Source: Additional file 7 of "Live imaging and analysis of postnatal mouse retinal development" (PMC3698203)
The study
The authors set up a CO2-independent culture of explanted newborn mouse retina for long live imaging, track the nuclei of single transfected cells, and sort the tracks by statistical clustering.

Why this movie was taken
It is the gene-disruption condition, to be compared with control retinas expressing H2B-GFP. Postnatal day 0 retinas were electroporated with a plasmid for an Ars2-GFP fusion protein (CMV promoter, nuclear), which the authors use to disturb the cell cycle. Bright spots are the GFP signal in transfected cells; untransfected cells are not visible. Single grey-scale panel. After 20 h of culture the retina was filmed by 2-photon microscopy for 48 h, one z-stack every 30 min (97 frames). The general methods describe maximum projections, aligned over time to correct drift, and imaging at a fold at the explant edge, which gives a cross-section-like view. No clock, scale bar or labels are visible in the two frames supplied; which edge is apical is not marked.

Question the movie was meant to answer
How do the Ars2-GFP-labelled nuclei behave over time, in position, movement and division?

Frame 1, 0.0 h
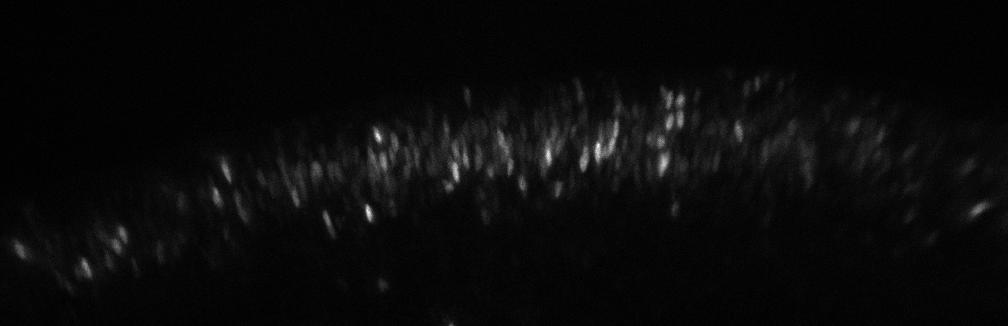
The newborn mouse retina is still building itself from a pseudostratified neuroblastic layer, where slender progenitors span the tissue among newly postmitotic neurons, many of them future rods. In such epithelia, progenitor nuclei shuttle with the cell cycle (interkinetic nuclear migration): they replicate DNA away from the apical surface, then move to it and divide. Ars2 works with the nuclear cap-binding complex in RNA processing, including microRNA production, and supports proliferation. The excess fusion protein is meant to disturb the cycle, so the film tests whether nuclear travel and division change too.

At the start, transfected cells populate a curved band, and most nuclei are elongated across its thickness, as expected in crowded, radially organised tissue. Their brightness varies widely, probably reflecting plasmid dose and expression as well as depth. Most bright nuclei lie mid-band or toward the concave side, with fewer at the convex margin. If that margin is apical, which I only suspect, few labelled cells are near the site of division. Four similarly bright nuclei form two close pairs, perhaps related cells, but one frame cannot show ancestry. No division is identifiable; unlike H2B, Ars2-GFP may disperse at mitosis rather than outline chromosomes. Any Ars2 effect needs the control for comparison.

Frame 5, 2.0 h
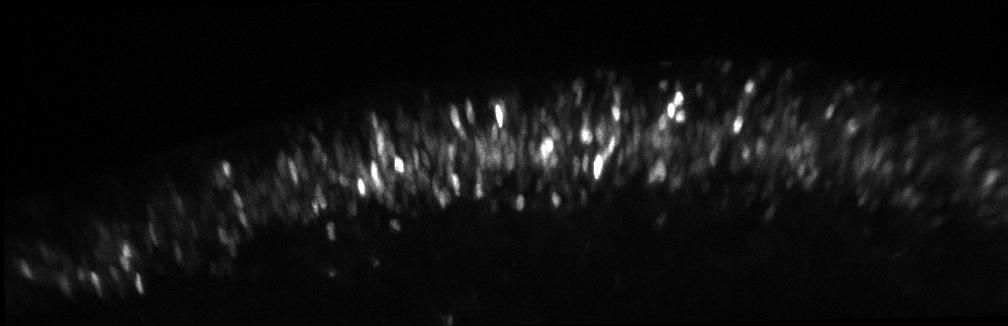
Labelled nuclei are already moving radially, each on its own course, so the Ars2-GFP cells have not lost nuclear motility. One bright mid-band nucleus climbs toward the convex margin, fastest between 1.0 and 1.5 h. Another, at the concave edge, rises about a third of the band's thickness, while a third slips slightly the other way and looks more compact. Nearby nuclei barely shift, so tissue drift alone cannot explain this. If the convex side is apical, the climbers could be G2 progenitors heading to divide, probably drawn by motors on their cytoskeleton, but postmitotic cells also move and neighbours can push nuclei passively.

Many nuclei brighten and more become visible, probably as the fusion protein accumulates, although a shift in imaged depth could contribute. The two close pairs now appear as about three nuclei in a tight cluster; overlap is the likely reason, and kinship remains untested. I see no definite division.

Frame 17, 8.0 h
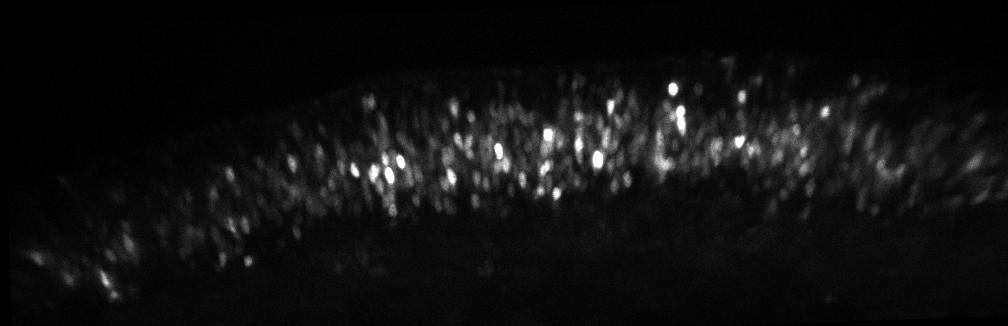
Nuclei now travel in both directions, which fits interkinetic migration continuing in the Ars2-GFP cells, though migrating postmitotic neurons could contribute. A bright nucleus near the convex margin retreats toward mid-band over about 2 to 6 h, then nearly stops. Nearby concave-edge nuclei barely shift, or shift the other way, so the retreat belongs to that cell. If the convex side is apical, this resembles slow return after an apical phase, but I see no division preceding it.

The tight cluster is loosening: from about 6 h its uppermost nucleus moves toward the convex margin, and by 8 h it is compact and round while its partners trail as a stacked pair. It could be nearing mitosis, though rounding alone cannot show that.

A large, elongated nucleus deeper in the band also becomes rounder yet hardly moves, so shape and travel can be uncoupled. Mid-band nuclei that separate may have been overlapping rather than dividing; I cannot confirm any daughters.

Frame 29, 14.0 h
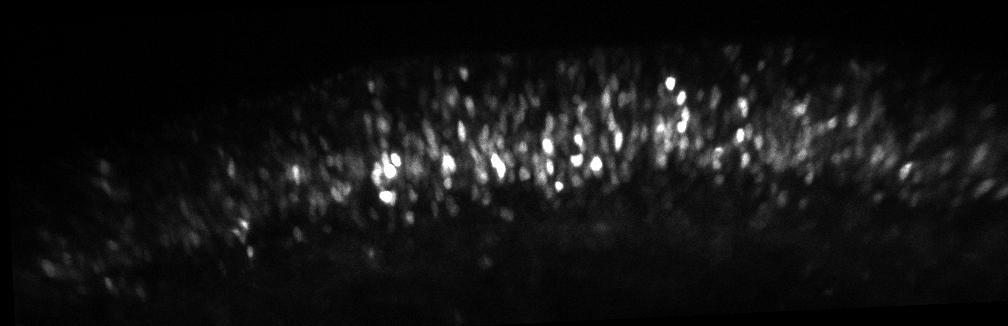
One Ars2-GFP cell travels to the convex margin and very probably divides there. On the thinner flank of the retina, a slender mid-band nucleus starts to climb after 8 h, reaches that margin by 10.0 h, and at 10.5 h has become a broad, grainy body lying across the band. By 11.0 h two equally bright bodies lie side by side; they stack by 12 h and are still distinct at 14 h, as sister nuclei would be. Interkinetic migration therefore still works in this cell, its Ars2-GFP stays visible through mitosis, and the convex margin is probably apical, the edge at which H2B-GFP control nuclei also round up and divide.

Elsewhere nuclei make independent, reversible excursions. In the cluster, the leader sinks back until about 9.5 h, the upper trailing nucleus jumps level with it between 10.5 and 11.0 h, and then one advances while the other retreats. Motor forces probably act against crowding in each cell. The leader stays compact and single for six hours, too long for ordinary mitosis, and the large, deep nucleus stretches at 9 h and rounds again in place, so rounding alone is a poor sign of division.

By 14 h the third cluster nucleus's place holds two smaller, touching bodies, perhaps overlapping neighbours. Another bright nucleus appears to drop toward the concave margin.

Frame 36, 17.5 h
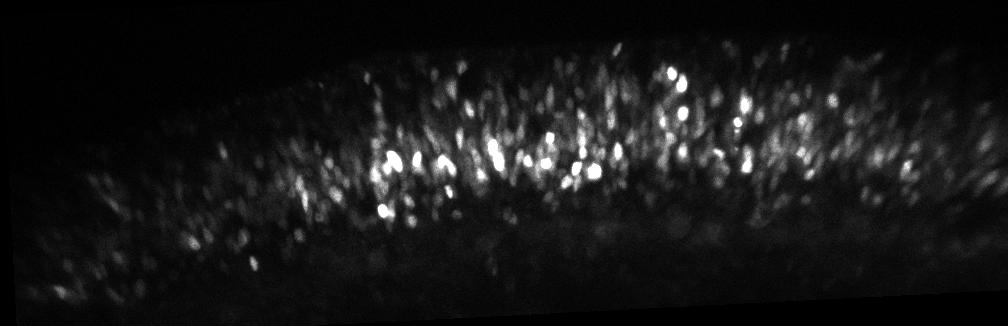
One Ars2-GFP cell is probably dying. Between 16.0 and 16.5 h a compact, bright nucleus to one side of the cluster is replaced by a smaller body with several specks, and by 17.5 h the main body is round, has fewer specks and sits nearer the convex margin. Several unequal pieces suit apoptotic nuclear breakdown better than division; engulfment by a neighbour could explain the late shift, but no engulfing cell is labelled. Developmental death is normal in newborn retina, so one event cannot be blamed on Ars2.

On the thinner flank, the two sister nuclei part further: by 15 h the lower has drawn about 30 per cent further toward the concave side than at 14 h, while the upper stays at the margin, as expected of a daughter leaving the apical surface.

In the cluster, the two touching bodies part by 14.5 to 15 h: the upper apparently joins the nucleus ahead, and the lower stays, then climbs between 15 and 16 h. This argues against fragmentation and favours two overlapping nuclei, though division is not excluded. The leader remains single, still short of the margin. Nearby, another nucleus moves toward the concave side until about 16 h, then stops, so travel remains bidirectional and intermittent.

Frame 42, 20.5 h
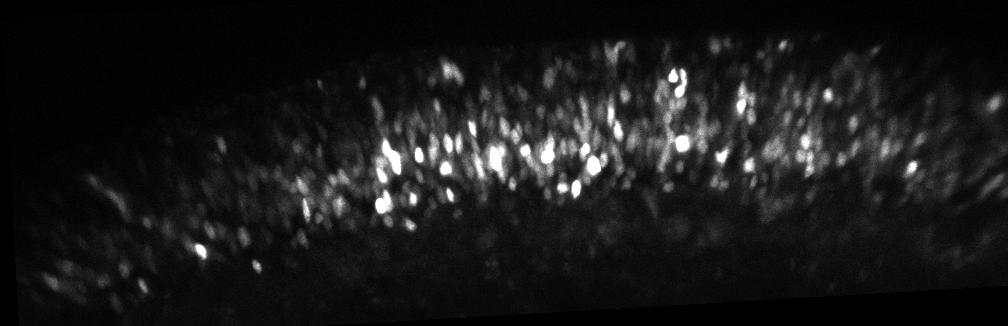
The cluster's Ars2-GFP nuclei now diverge in behaviour, showing that travel and nuclear shape are set cell by cell. One trailing nucleus holds its place until 19 h, then drops toward the concave side while the nucleus beneath it rises. By 20 h they are one large bright body, round by 20.5 h, so overlap in the projection is likelier than a cell rounding for mitosis.

Of the two leading nuclei, one stays compact; the other stretches between 19 and 19.5 h into a curved form that narrows between wider ends by 20.5 h. The nucleus is probably bending through crowded neighbours. Division seems less likely, because no separate daughters appear over an hour, though two overlapping nuclei remain possible.

The suspected dying cell becomes irregular and hollow again at 18 to 19 h, so its fragments had not steadily cleared as I implied. A compact body occupies the site from 19.5 h, perhaps condensed remains or a neighbour; death remains probable, unproven.

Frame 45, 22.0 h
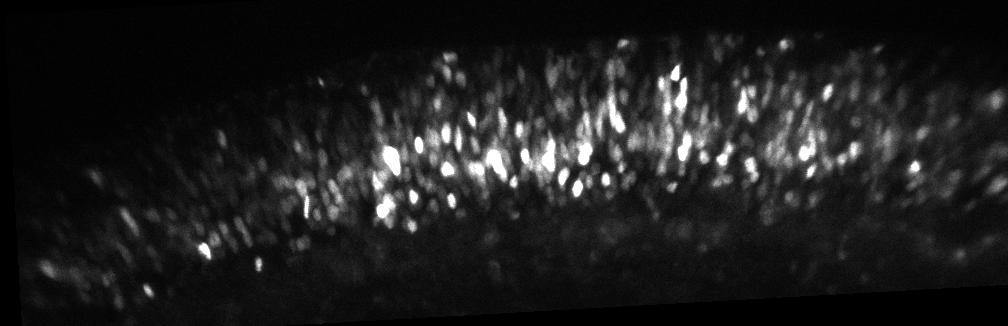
Neighbouring Ars2-GFP nuclei pass one another in opposite directions, so travel remains cell-specific. Near the concave edge, a large round nucleus climbs toward mid-band until about 21.5 h and meets a smaller one above it. Beside it, a small nucleus drops toward the concave margin, fastest between 21.0 and 21.5 h. Such exchange could reflect separate motor forces or one nucleus displacing another; if the convex side is apical, the climber may be a progenitor, but it shows no division.

In the cluster, the round body elongates by 21.0 h and has two stacked lobes by 22.0 h. Since two nuclei converged there earlier, this fits their partial separation, though late division is not excluded. The curved leader has not split by 22.0 h: its waist fills and its bulk lies toward the concave end. This fits either a single nucleus deforming as it squeezes between neighbours or two nuclei lying over one another. Its compact companion becomes pointed toward the convex margin at 22.0 h but barely advances.

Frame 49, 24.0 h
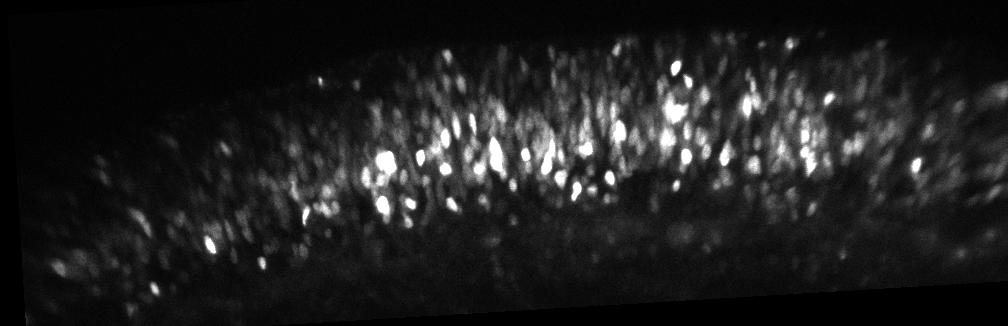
Ars2-GFP nuclei in the cluster disengage from their contacts and move apart. The curved leader, still one body at 22.5 h, appears as two by 23.0 h. The smaller stays toward the convex margin, while the larger sinks toward the concave side and merges in projection with a neighbour by 23.5 to 24.0 h. Their unequal sizes, after more than three hours joined, favour two overlapping nuclei over cytokinesis, though delayed division or fragmentation remains possible. The two stacked lobes below also part by 23.5 h as the lower one retreats, supporting the overlap explanation there.

An elongated mid-band nucleus shortens abruptly by 22.5 h, becomes a smooth oval and slips slowly toward the concave side. The nucleus is probably relaxing after squeezing past its neighbours, since it yields no visible daughters. The climber and its partner are reduced to one small round body by 22.5 h; condensation or a departure in depth could explain this.

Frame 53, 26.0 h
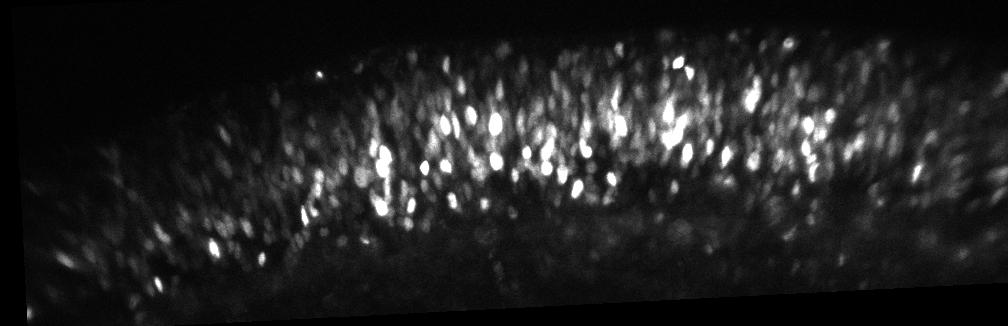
Two Ars2-GFP nuclei emerge mid-band from what was one long, bright body at 24.0 h. They are distinct by 24.5 h; the upper rises toward the convex side until about 25 h and then nearly stops, while the lower barely moves. Division is possible, but the upper is larger and neither rounded up first, so I favour two nuclei that had overlapped, one moving off under its own motor forces.

Nearby, one nucleus rises as its narrower neighbour sinks until 25 h, and they end side by side, so opposite travel persists. A slender nucleus just above widens by 26.0 h, probably as local squeezing eases.

A large body nearer the concave side resolves into two stacked lobes, with a thin strand reaching the nucleus below. The strand could be a constricted nucleus or labelled process; it is not evidence of a division bridge.

A compact mid-band nucleus dims by 24.5 h and stays diffuse; mitotic dispersal should reverse sooner, so departure from the imaged depth or death is likelier.

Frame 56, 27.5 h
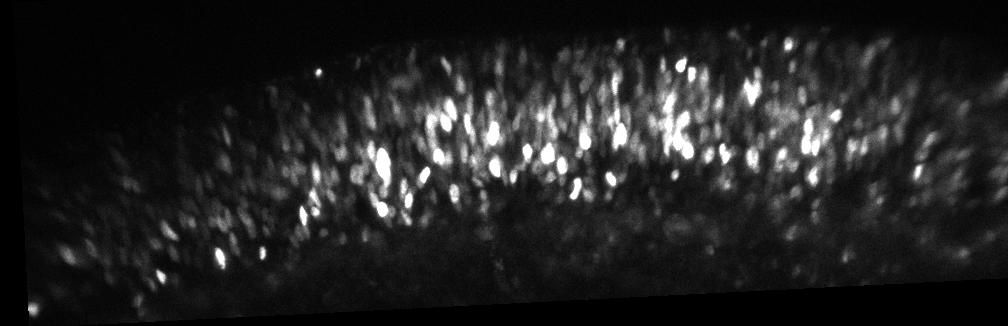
Ars2-GFP nuclei keep reversing direction and reshaping as they pass one another. The narrow mid-band nucleus that sank beside its neighbour before 25 h now climbs past it toward the convex side, widening by 27.5 h, while that neighbour stays put. The slender nucleus that had widened sinks after 26.5 h and narrows again, so its shape probably follows local squeezing rather than the cell cycle.

The upper nucleus of the pair that separated at 24.5 h drifts back toward its partner. This reversible spacing suits independent nuclei better than recent sisters, though it cannot exclude kinship.

A faint, curved band strengthens in mid-band, beside these neighbours, and reaches a rising nucleus by 27.5 h; it could be a stretched nucleus, aligned dim nuclei or labelled cytoplasm. Nearer the concave side, the thin strand gives way to a small oval body by 27.0 h, favouring a constricted nucleus over a process. A diffuse, grainy body compacts at 27.0 h, then largely fades, perhaps through death or departure in depth. I see no definite division.

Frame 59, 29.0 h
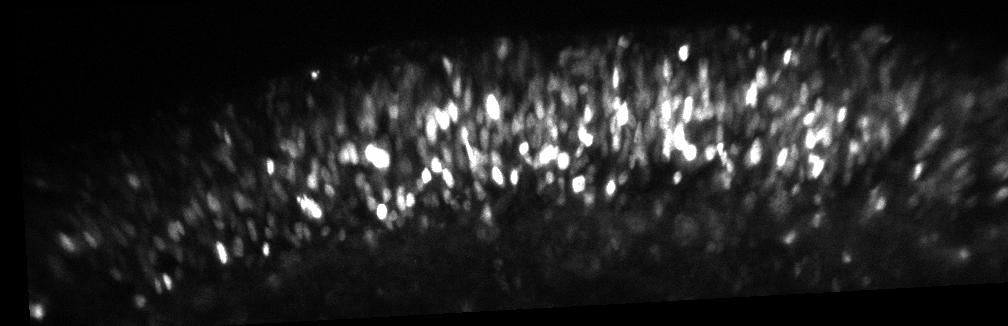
One Ars2-GFP nucleus can still make a rapid directed jump. A bright mid-band nucleus barely moves until 28.5 h, then climbs sharply toward the convex side by 29.0 h while the one beneath it sinks slightly. If that side is apical, this burst resembles motor-driven G2 migration, but it need not come from a dividing cell: in developing mouse retina, postmitotic rod nuclei also make rapid, dynein-driven apical trips (PMC8356022). Release from a crowded spot could look similar. Another climbs steadily from the concave edge, narrowing as it goes.

A slender nucleus nearby sinks and draws out into a thin tail by 28.5 to 29.0 h, probably squeezing through a tight gap. The faint curved band I could not identify contracts into a compact nucleus by 28.5 h, which favours a stretched nucleus over cytoplasm.

In a second cluster, nearer the thin flank, a large nucleus shortens as a smaller one sinks against it, and the joined body at 29.0 h reflects that meeting, not a division. Beside it, a grainy body becomes two parallel bars by 29.0 h; division is possible, but adjacent nuclei are likelier so far from either margin.

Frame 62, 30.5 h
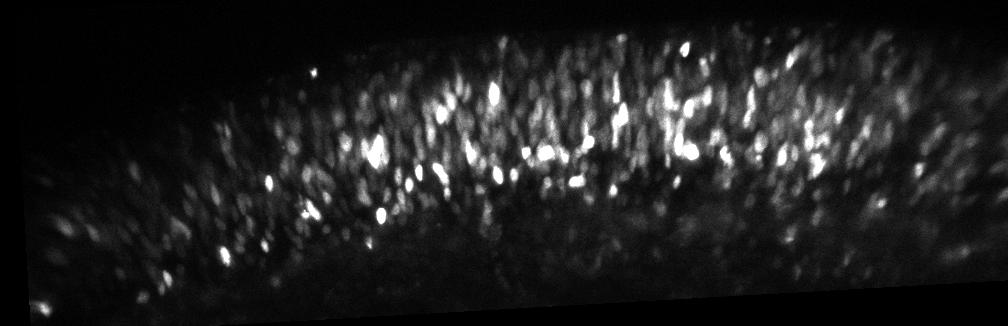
One cell near the thin flank is breaking up while its neighbours keep reshaping and moving. Concave to the second cluster, a bright, irregular body at 29.0 h sheds a string of round specks toward the convex side by 29.5 to 30.0 h, and the specks lie clumped against it by 30.5 h. Several round, unequal pieces favour apoptotic fragmentation over division. The parallel bars seen beside that cluster are a different object; they draw into one dim body, so they were probably touching nuclei.

The slender, tailed nucleus shifts its bulk from its convex-side end to its concave-side end by 30.5 h, leaving a tapered tip behind. This supports my guess that it was squeezing through a tight gap. Nearer the concave edge, a small bright nucleus hardly moves until 30.0 h, then jumps toward mid-band by 30.5 h. Motor pulling or sudden release from crowding could each explain that. Two nuclei beside its path, separate at 29.0 h, merge into one oblique body by 30.0 h, so they overlap or touch rather than divide.

Another bright nucleus climbs slowly and narrows toward the convex margin. A faint strand ahead of it at 30.5 h may be its radial process.

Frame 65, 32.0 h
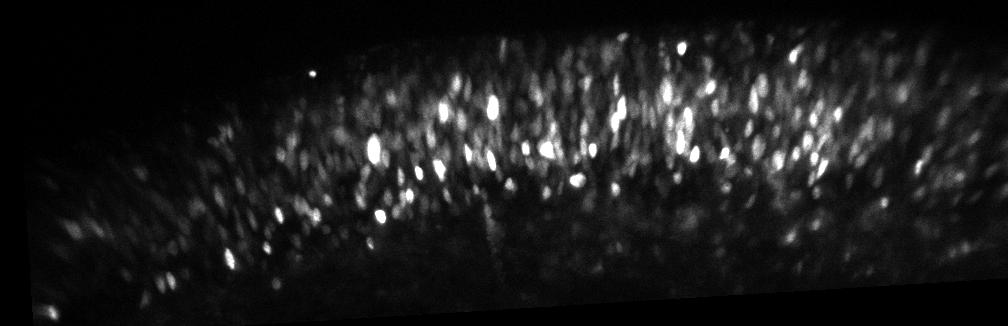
The Ars2-GFP cells keep sorting themselves nucleus by nucleus, and one more is probably dying. Near the concave side, a nucleus with a small body beside it becomes irregular by 31.0 h, a bright crescent with scattered specks at 31.5 h, and only a faint remnant by 32.0 h. This resembles apoptotic chromatin condensation and fragmentation, though loss in depth is possible and Ars2 cannot be blamed without the control. The fragmenting body concave to the second cluster, near the flank, also clumps and dims, as expected of a dying cell.

Elsewhere, a large, round body resolves into a small and a larger nucleus at 31.0 h. Their unequal sizes favour former overlap over division. Above them, a bright nucleus loses contact with its neighbour and sinks slowly, narrowing, probably into a tight gap.

To one side of the second cluster, another nucleus holds still until 31.0 h, drops quickly by 31.5 h, then slows while a nearby one stays put. That cluster ends as one smooth oval, its partners having faded, left the imaged depth or slipped behind it.

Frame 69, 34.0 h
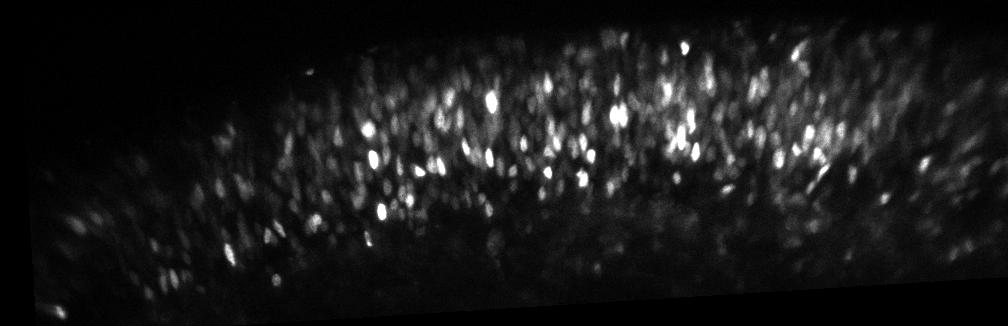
Ars2-GFP nuclei that looked fused are separating as each follows its own path, so crowding and overlap still explain most apparent pairs. A large mid-band body resolves when its bright nucleus sinks toward the concave side from 32.0 to 33.0 h and then stops, leaving a dimmer, triangular one behind. Above it, another nucleus appears to narrow and climb toward the convex side, becoming compact by 34.0 h. The opposite travel suggests cell-specific motor forces, perhaps helped by release from crowding.

Two stacked nuclei nearby slip past each other and sit side by side from 33.5 h, which shows contact without fusion or division. In the second cluster, near the flank, the smooth oval gives way to an upper, dimmer nucleus and a lower, brighter one by 33.0 h. One partner was probably hidden behind the other, though division cannot be excluded.

Near the concave edge, a rounded body draws out sideways at 33.5 h, then becomes lobed. Tangential squeezing or early death could cause this; no fragments confirm death.

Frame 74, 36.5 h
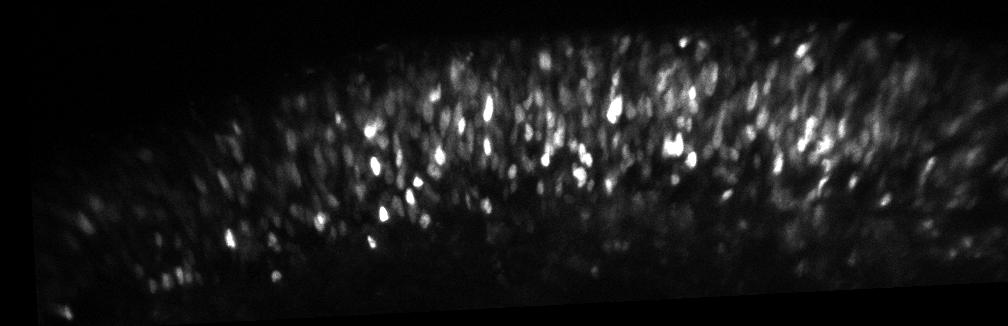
Ars2-GFP nuclei still make directed trips, but these end in very different ways. One bright, tapered nucleus climbs toward the convex margin, fastest from 34.0 to 35.0 h, then creeps and becomes dimmer and rounder. If that side is apical, this resembles a progenitor approaching division. It remains single for 1.5 h, however, so relief from squeezing or a shift in depth could equally explain the rounding.

A second nucleus apparently jumps from mid-band by 34.5 h, climbs until 35.0 h, stalls, then slips back at 36.5 h, so a fast ascent does not commit it to reaching the margin. Beside it, the brightest nucleus stretches and narrows only at 36.5 h, probably squeezing toward the concave side.

The bright nucleus that had left its triangular partner climbs back to touch it by 36.5 h, again favouring reversible contact over sisterhood. Near the concave edge, what is probably the lobed body gathers into one compact form by 35.5 h without fading, weakening my early-death suggestion. I see no definite division.

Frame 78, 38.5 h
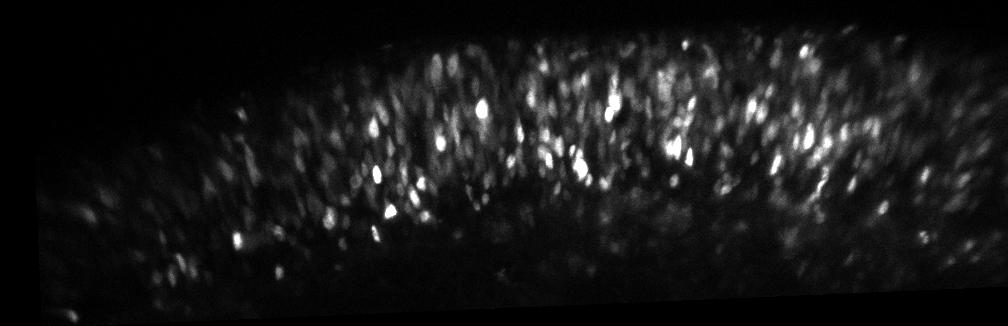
Ars2-GFP nuclei reach the outer part of the band, where division would be expected, without one that I can confirm. A nucleus already toward the convex side climbs steadily until 38.0 h and looks much larger and dimmer at 38.5 h, beside another that barely moves. If that margin is apical, it could be a progenitor swelling before mitosis, but overlap with a pale neighbour would look the same. The earlier climber that had rounded there slips back until 37.5 h, stretches toward the margin at 38.0 h, and appears as two unequal, stacked bodies at 38.5 h. Division is possible; without a rounded stage or equal sisters, overlap is at least as likely.

At the concave edge, a lobed body gives way by 38.0 h to a row of about three small, smooth ovals of similar size, still separate at 38.5 h. Smooth outlines suit overlapping nuclei moving apart better than apoptotic fragments, though death is not excluded.

The bright nucleus that stretched at 36.5 h shortens back into an oval and keeps its slightly deeper position, as a nucleus would after squeezing past a neighbour. The nucleus beneath it fades by 37.5 h, perhaps leaving the imaged depth. Two nearby bright groups converge into one large body by 38.0 h, probably by overlap or contact.

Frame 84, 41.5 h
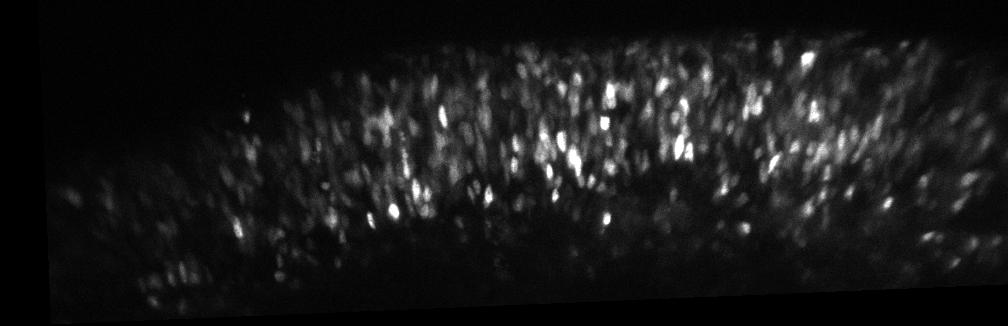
Nuclei at the convex margin change shape in ways that could be mitotic, while deeper ones make short, reversible trips. The climber that looked large and dim at 38.5 h is compact and bright at the margin at 39.0 h, lying across the band, then narrow and radial again at 39.5 h. Beside it, a large, pale, rounded body appears at the margin at 40.0 h and is gone by 40.5 h. Both resemble a cell rounding up to divide, but I see no separated pair of daughters, so overlap or a change in depth remains possible.

At the concave edge, the small ovals persist for another three hours, while a nucleus just above sinks beside them by 40.0 h, then brightens, which supports separate nuclei rather than debris.

In mid-band, one nucleus climbs toward the convex side and narrows until 40.0 h, slips back by 40.5 h, then creeps up again, probably as its motors work against crowding. A bright oval near it holds its place until 39.5 h, then tapers and fades, through departure in depth or reporter loss. The large joined body slims into a slender nucleus by 41.0 h and detaches from smaller neighbours, as expected of overlap. Beyond the dense band's concave margin, a compact bright cell stands out from 39.0 h and stays put; it could be a neuron in the inner retina, a condensed dying cell or one entering the imaged depth.

